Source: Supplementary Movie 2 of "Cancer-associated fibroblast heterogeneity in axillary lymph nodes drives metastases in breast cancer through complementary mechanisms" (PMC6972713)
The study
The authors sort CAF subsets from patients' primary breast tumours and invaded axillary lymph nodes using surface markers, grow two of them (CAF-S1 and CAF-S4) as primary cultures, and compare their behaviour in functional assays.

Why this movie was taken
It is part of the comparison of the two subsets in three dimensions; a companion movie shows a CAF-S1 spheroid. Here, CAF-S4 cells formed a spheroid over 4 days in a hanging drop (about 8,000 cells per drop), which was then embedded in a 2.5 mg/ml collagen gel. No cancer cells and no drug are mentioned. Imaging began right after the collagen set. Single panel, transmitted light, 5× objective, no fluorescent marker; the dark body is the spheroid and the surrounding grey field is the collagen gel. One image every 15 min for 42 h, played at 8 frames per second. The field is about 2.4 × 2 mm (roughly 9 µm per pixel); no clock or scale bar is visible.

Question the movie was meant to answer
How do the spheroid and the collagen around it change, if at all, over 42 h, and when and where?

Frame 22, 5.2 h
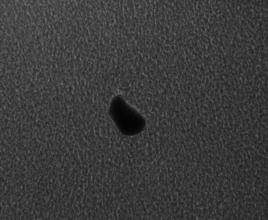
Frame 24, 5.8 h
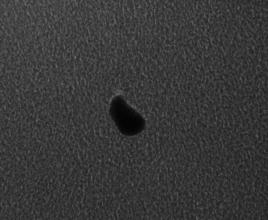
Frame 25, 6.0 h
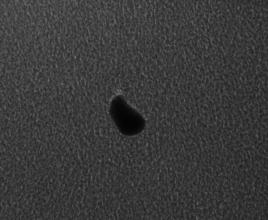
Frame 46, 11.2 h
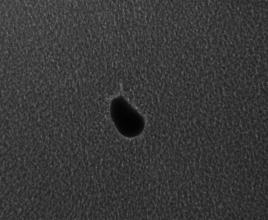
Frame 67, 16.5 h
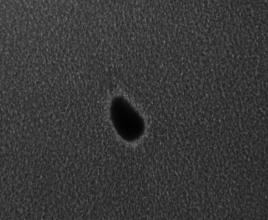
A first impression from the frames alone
Gel displacement becomes almost independent of distance from the spheroid. The notes measure inward motion that is larger near the core early on (about 15 versus 9 µm over 5.2-11.2 h). Later it is nearly equal near and far (about 11 µm everywhere over 22.5-27.8 h). The final totals are about 90 µm near and 70 µm far. In a linear elastic medium, displacement around a small contracting body should fall steeply with distance. In other work, fibrous collagen carries tension further because fibres align in tension and buckle in compression. The flattening over time suggests the load-bearing region grew until it met the gel boundary, or that a second, bulk process such as gel release from the dish or syneresis joined in. The movement is measured; the mechanism is inference.

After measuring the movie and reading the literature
Fibroblast cluster ends up reeling in distant gel
In one movie, a cluster of contractile breast-tumour fibroblasts first pulls mainly on nearby collagen, but after about a day gel 0.3 mm and 1.2 mm away moves inward at nearly the same average speed; the cause was not tested.

The cause of this result could not be tested: there is no cell-free gel, no second CAF-S4 movie and no view of the gel edge. The motion itself is well measured.

What is seen, in 1 of 1 CAF-S4 movies: the spheroid draws collagen inward for 42 h, and the reach of the pull grows. Tracking, checked on frames warped by known fields, shows gel at 0.32 mm at first moving four times faster than gel at 1.2 mm. Near gel peaks at 9-12 h and then slows by half; far gel speeds up about five-fold. By 30-42 h both move at about 6 µm per 3 h, and the decay exponent has fallen smoothly from 1.1 to about 0. The left-right closing speed, which uniform drift cannot alter, agrees, and so does gel beyond the cell halo. The late motion is not equal in all directions: about 8 µm per 3 h horizontally and 4 vertically.

The 1 CAF-S1 movie does not show it before 24 h: gel moves far less and speed falls steeply with distance. Its far exponent also drops later, when invading cells confuse the reading, and its far speeds may be underestimated. One spheroid per subset cannot support a subset claim.

Why might it flatten? A linear elastic gel does not do so. A published collagen model, in which fibres buckle under compression and stiffen under tension, flattens only partly when its edge is held. With a free edge at 2.5-3.5 mm it follows much of the course, and at 2.5 mm the near and far totals. Gels were drops in wells, so a near edge is plausible, but its size and attachment are unknown. Against this, the model starts too steep, is sensitive to parameters and ignores the directional difference. Most important, held-out fits cannot separate a flat late field from 1/r pulling plus growing uniform shrinkage. Shrinkage common to all gels is disfavoured by CAF-S1; shrinkage or release of this gel alone is not. The reader's two options both remain open, and I favour stiffening plus a mobile edge at about 45%.

The source paper reports that CAF-S4 spheroids pull more and measures whole-gel contraction and single-cell traction; I found no distance profile. Flattening over time around tumour spheroids, explained by stiffening, is already published (PMC7192581). This is a new case of a known kind; what remains new is flat speed out to 1.2 mm around one CAF-S4 spheroid.

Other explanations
1. Bulk shrinkage (syneresis, evaporation, partial release) added to local pulling: about 25%. For: 1/r plus A·r describes every window as well as or nearly as well as the flat field, with A rising from about 0 to 2-3 µm per 3 h. Against: CAF-S1 gel moves only 0.5-1.4 µm per 3 h at 1.2 mm, so it would have to be specific to this gel. Untested without a cell-free gel.
2. Fibre stiffening alone in a large or clamped gel: about 12%. It flattens, but to n about 0.43-0.66.
3. Abrupt detachment of the drop: about 6%. No step in n(t); gradual slip belongs to the favoured account.
4. Plastic or poroelastic spread of load: about 7%. Not modelled.
5. Magnification, focus or lens change alone: about 3%. The pure linear-in-r fit is worse (late 2.2-2.7 against 1.9-2.2 µm).
6. Tracking, codec or drift artefact: about 2%. Checks speak against it.
Contributor only: outward-moving cells may lower the innermost late speeds; flattening persists beyond 650 µm.

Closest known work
Nearest: PMC7192581 (opened). PIV around cancer spheroids in collagen; reports 'progressing flattening of the deformation field' over 24 h from strain stiffening, with model near-field exponent going from -2 to about -0.2. Same: the phenomenon and its fibre explanation. Different: cumulative displacement, tumour cells, 1.2 mg/ml collagen, model boundary fixed at 2 cm.
Left as new: in 1 CAF-S4 spheroid, hourly speed flat to 1.2 mm by 30-42 h, and a candidate role for the gel edge or bulk shrinkage.
PMC4896628 (opened): collagen flow to CT26 spheroids speeds up then slows, ascribed to stiffening.
PMC6478854 (opened): single myofibroblasts, model with expanding displacement field.
PMC11069407 (opened): far-field inward gel motion around glioblastoma spheroids, surface-tension account.
PMC10585335 (opened): displacement against distance with stromal cells in a separate layer.
PMC13738475 (abstract only): fibroblast spheroids pull radially and synchronise over up to 2 mm.
Not opened: PMC11244807, PMC4739727, PMC5331102.

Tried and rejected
Rejected: linear-in-r motion alone; linear elasticity with either edge; fixed pattern in S4 as the cause (long-lag correlation 0.07-0.10; the excess-variance estimate is higher, 0.21).
Not rejected: 1/r plus uniform shrinkage.
Failed or unusable: first profile script (rerun as); long-lag tracking of S1; 20 mm free-edge model.
Unresolved: stage drift against gel translation of about 2-5 µm per 3 h; model-dependent late convergence centre, which sits uneasily with the flat left-right profile if taken literally.

